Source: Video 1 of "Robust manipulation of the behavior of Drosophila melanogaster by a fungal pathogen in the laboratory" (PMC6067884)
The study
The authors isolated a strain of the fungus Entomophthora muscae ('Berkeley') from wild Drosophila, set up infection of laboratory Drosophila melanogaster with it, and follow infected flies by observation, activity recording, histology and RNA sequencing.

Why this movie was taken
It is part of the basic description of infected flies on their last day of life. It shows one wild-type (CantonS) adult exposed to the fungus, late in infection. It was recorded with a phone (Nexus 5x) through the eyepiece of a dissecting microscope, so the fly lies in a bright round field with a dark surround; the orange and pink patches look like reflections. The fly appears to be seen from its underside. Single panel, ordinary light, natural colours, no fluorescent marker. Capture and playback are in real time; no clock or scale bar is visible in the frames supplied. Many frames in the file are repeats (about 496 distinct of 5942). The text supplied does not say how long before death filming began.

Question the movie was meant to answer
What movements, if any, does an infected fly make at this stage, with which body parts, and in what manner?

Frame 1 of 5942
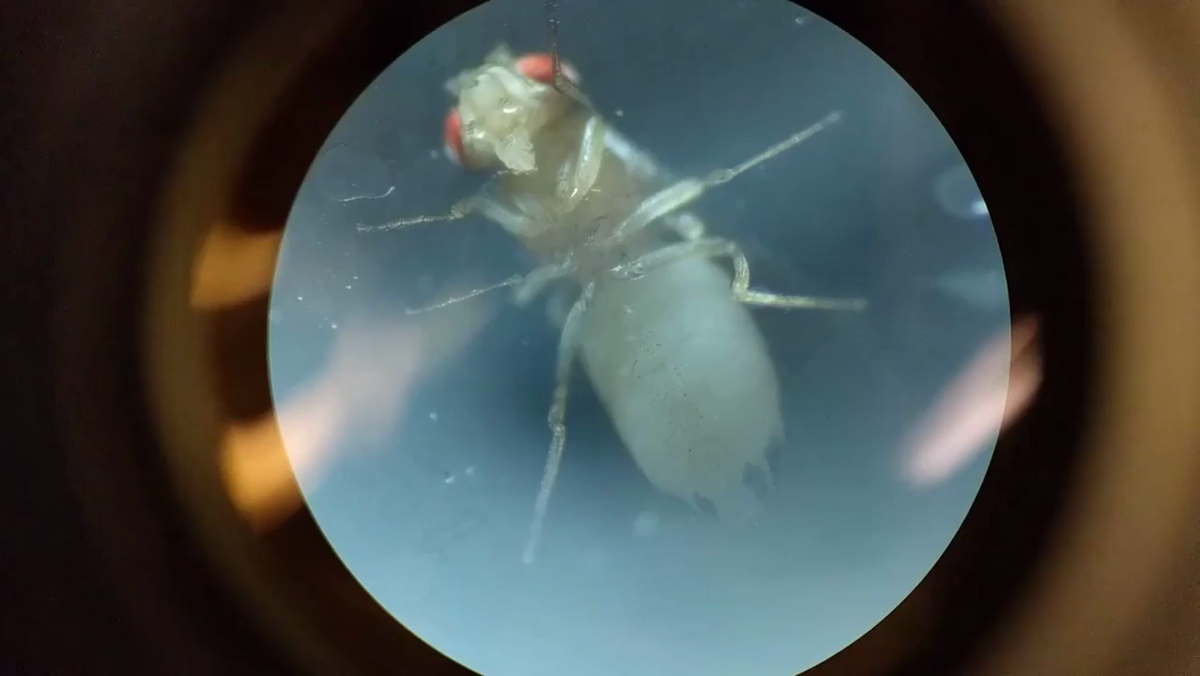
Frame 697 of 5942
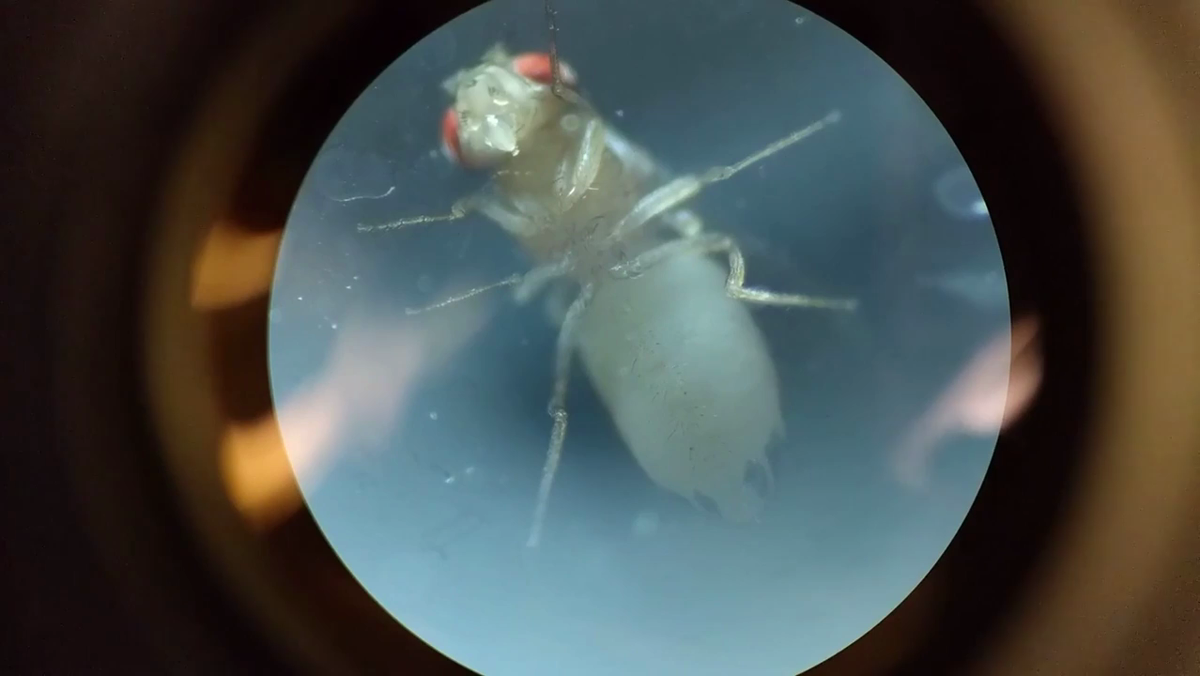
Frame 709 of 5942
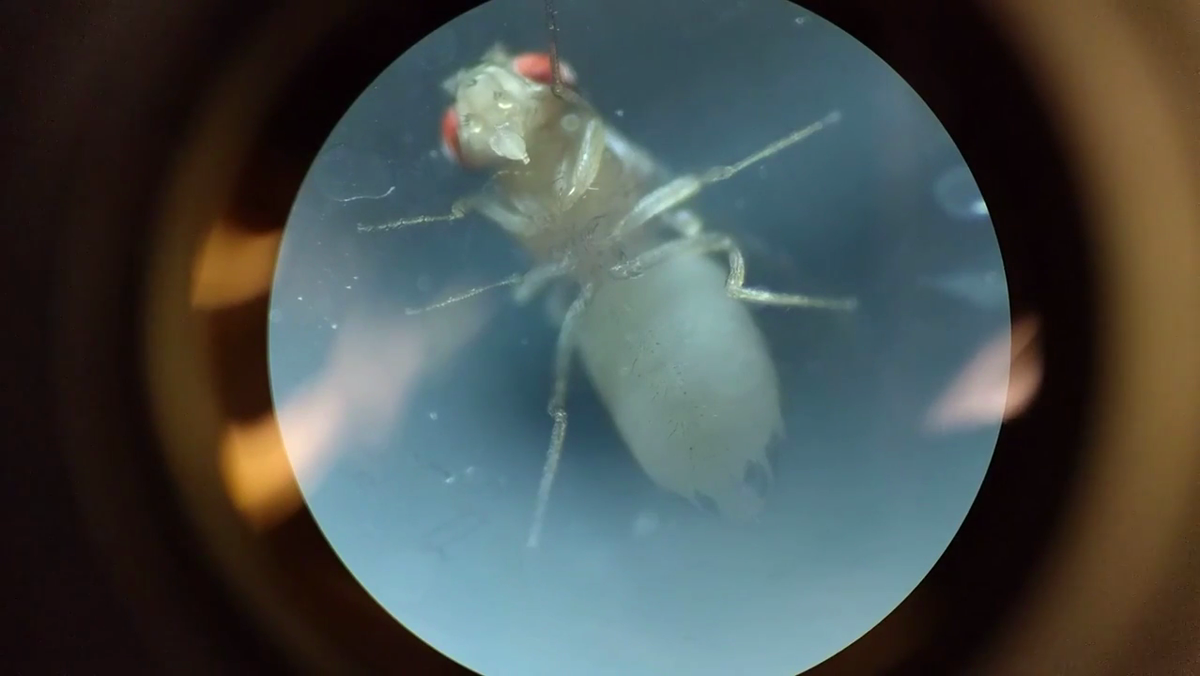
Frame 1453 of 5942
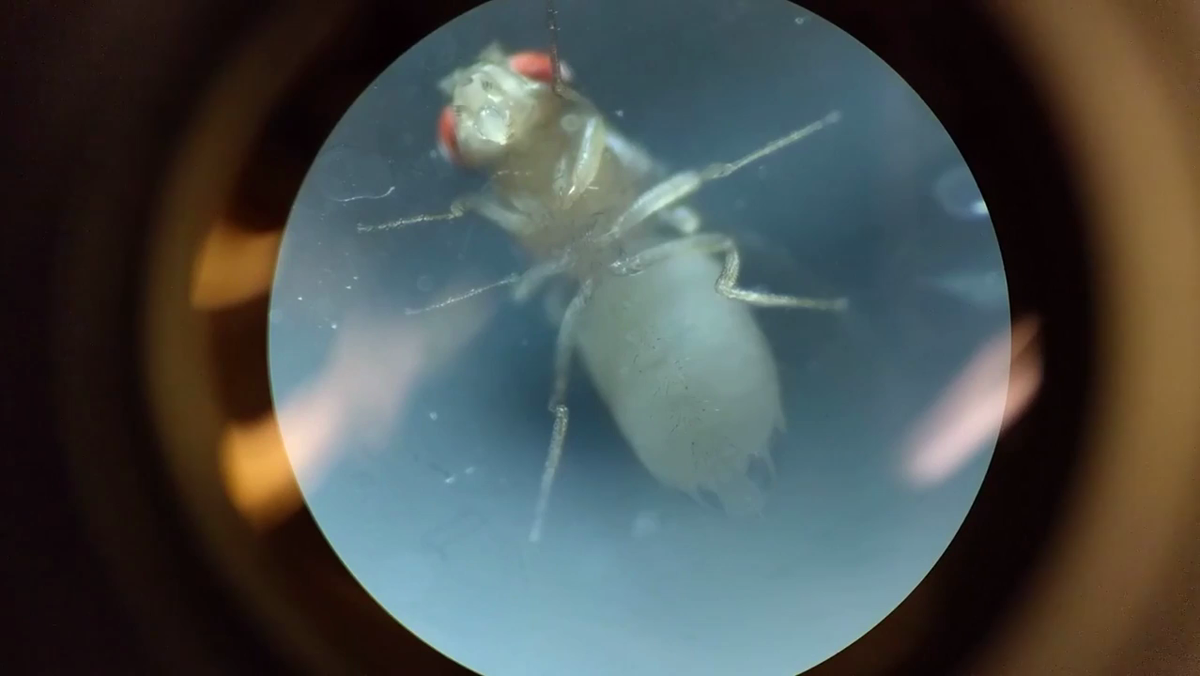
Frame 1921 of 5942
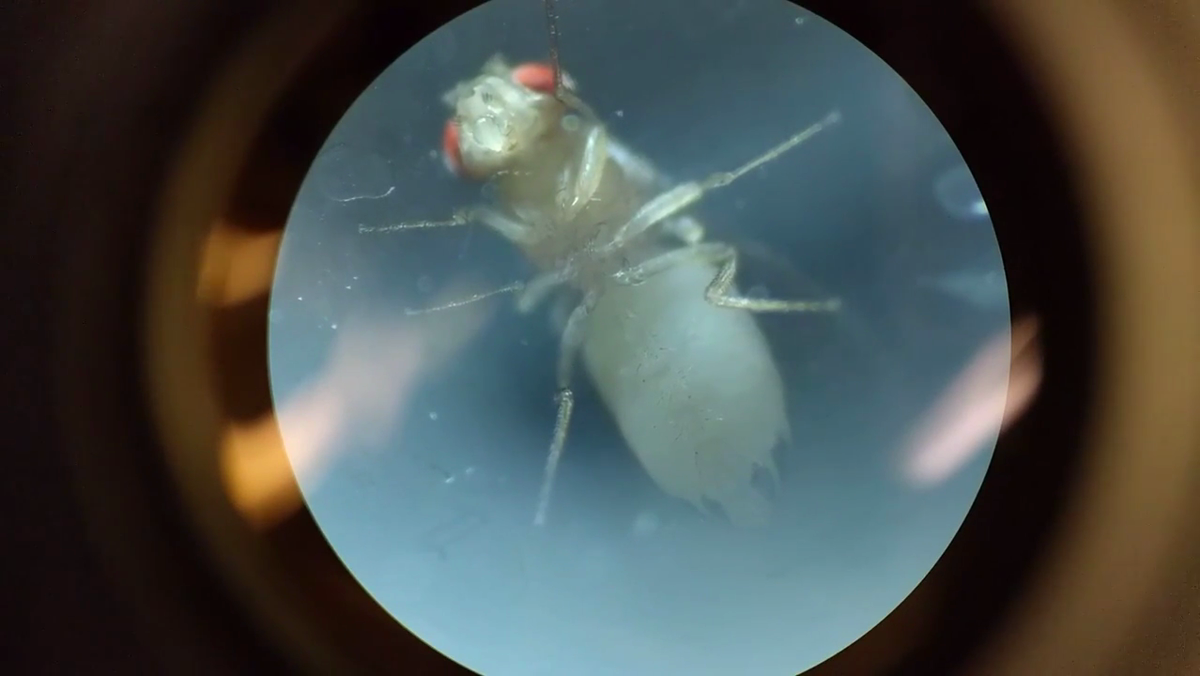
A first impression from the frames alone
Proboscis is held out, snaps back, then makes about eight brief strokes while the legs stay planted. Seen: the proboscis is held out for about 650 frames with small in-and-out movements. It withdraws within about 10 frames, then darts out about eight times between 709 and 1201. The strokes stop afterwards, and the last full one reaches farthest. Front and middle feet do not step. Known: proboscis extension is normally a brief, taste-driven reflex, and extension precedes gluing in this infection. Inference: the feeding motor system is driven rhythmically from within while walking output is low. This looks like repeated tries at extension rather than one locked extension.

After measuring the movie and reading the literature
Dying infected fly repeatedly pokes out its mouthparts
One fly near death from a fungal infection held its mouthparts out, pulled them in abruptly, then poked them out at least seven more times; whether the infection causes this is untested, because no healthy fly was filmed and the poking took place while the lighting was disturbed.

What could not be tested comes first: there is one fly, no uninfected control, no second fly at this stage, unsteady lighting and no firm frame rate. Cause and mechanism are therefore open.

What is seen is clear. The proboscis is out at frame 1 and shakes by a few pixels until about 651. It is then pulled in within one 10-frame step (72.5 to 49 px). From 711 to 1201 it makes at least seven large strokes (21-34 px above baseline); afterwards the same measure never exceeds 3 px to frame 2091. Eye and background are fixed to within 0.4 px at the frames checked, so this is not drift. The last stroke is the farthest and the only one of seven to regain the held position. The feet do not step, but legs creep 1-1.6 px, one foreleg patch flickers at 711 and 1201, and the body shifts at 341-390 and 1530-1590, so 'planted' is only roughly right.

Fast retraction suggests that proboscis muscles still work. A review allows that bloating alone might push the proboscis out; abdomen width does not change at strokes, which speaks against large pressure pulses, although abdomen frame differences rise at 661, 751 and 1201. So active movement is preferred but inferred.

'Rhythmic' and 'from within' are weaker. Intervals run from 40 to 180 frames. The tip carries a bead and the held tip overlies specks, so taste or stickiness may matter. All seven strokes lie within or at the edges of a period when the field was about 2% dimmer, three near abrupt changes. Withdrawal came before it, and two later dim periods brought no strokes, so light is unlikely to be the whole story, but it counts against a purely internal drive. 'Repeated tries' is a purpose that the movie does not show: six of seven strokes fall short and the proboscis then stays in for thousands of frames.

The source paper, citing this movie, already reports slow, shaky extension and tip drops; it does not describe the withdrawal or the bout in the text read, and Figure 2E is a single still. Healthy flies make bouts of proboscis extensions, so this may be ordinary behaviour persisting in a dying fly. Timing cannot decide, as Fig 2F clock times and Video 2 frame numbers do not fit 30 frames per second.

Verdict: a real detail of a known behaviour in one fly. Side-view filming of infected and mock-exposed flies on clean glass, without handling, would decide.

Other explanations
1) Taste, touch or stickiness: the held tip lies on specks in projection and carries a bead (about 15%). Against: 6 of 7 strokes do not reach the specks; contact unproven. 2) Operator or light disturbance (about 15%): the reflection is interrupted at 701-711 and 1001-1011, the field is about 2% dimmer from 721 to 1191 and recovers at 1201. All 7 strokes lie within or at the edges of that period, and 3 of 7 (711, 1021, 1201) within about 20 frames of an abrupt change. Against: withdrawal at 661 comes first; later dim periods 1551-1651 and 1951-2071 have 0 strokes by the same measure, though the first overlaps a body shift; 4 of 7 strokes match no interruption. 3) Passive extension by internal pressure alone (about 5-10%). Against: fast retraction, unchanged width. For: abdomen frame difference rises at 661 (1.10), 751 (1.20) and 1201 (1.51, baseline 0.97, MAD 0.055), and width was read at one level only, every 10th frame, so small or brief pulses are not excluded. 4) Ordinary proboscis-extension bout of any quiet fly, not due to infection: compatible with the best explanation and untested. 5) Drift, focus or repeated frames: excluded (under 1%).

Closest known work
Nearest in this infection: PMC8588673 (opened), review: extension 'often shakily' without labellar opening, droplet on tip; may be purely mechanical from bloating. Nearest for the movement: PMC10881036 (opened in part), tethered healthy flies make bouts of rhythmic proboscis extensions asleep and awake, about 1.5 s apart. Same: repeated strokes in a quiet fly. Differs: uninfected, tethered, more regular; timing cannot be compared while frame rate is unsettled. LEFT AS NEW: only the withdrawal and the bout of at least 7 strokes in 1 infected fly. Others opened in part: PMC12188248 (repeats the sleep finding), PMC5315463 (motor neurons for extension and retraction), PMC10259475 (extension as a stage), PMC5417710 and PMC10765058, extended proboscis only; PMC11813078 (proboscis extension is a standard behaviour of free healthy flies); PMC12262267 (no match for proboscis).

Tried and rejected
Drift, focus and repeated frames: rejected. Abdominal squeeze: no width change, but abdomen difference rises at 661, 751 and 1201, so only large pulses are rejected. Light or operator as sole trigger: weakened, not rejected. Specks made by the strokes: rejected, the exposed part is present at frame 1 and the rest as soon as the proboscis withdraws. Conversion to seconds: dropped. Searches for repeated extension and retraction in infected flies found nothing closer; that is not proof of absence. Not done: stroke count after frame 2091 beyond viewing the kymograph.

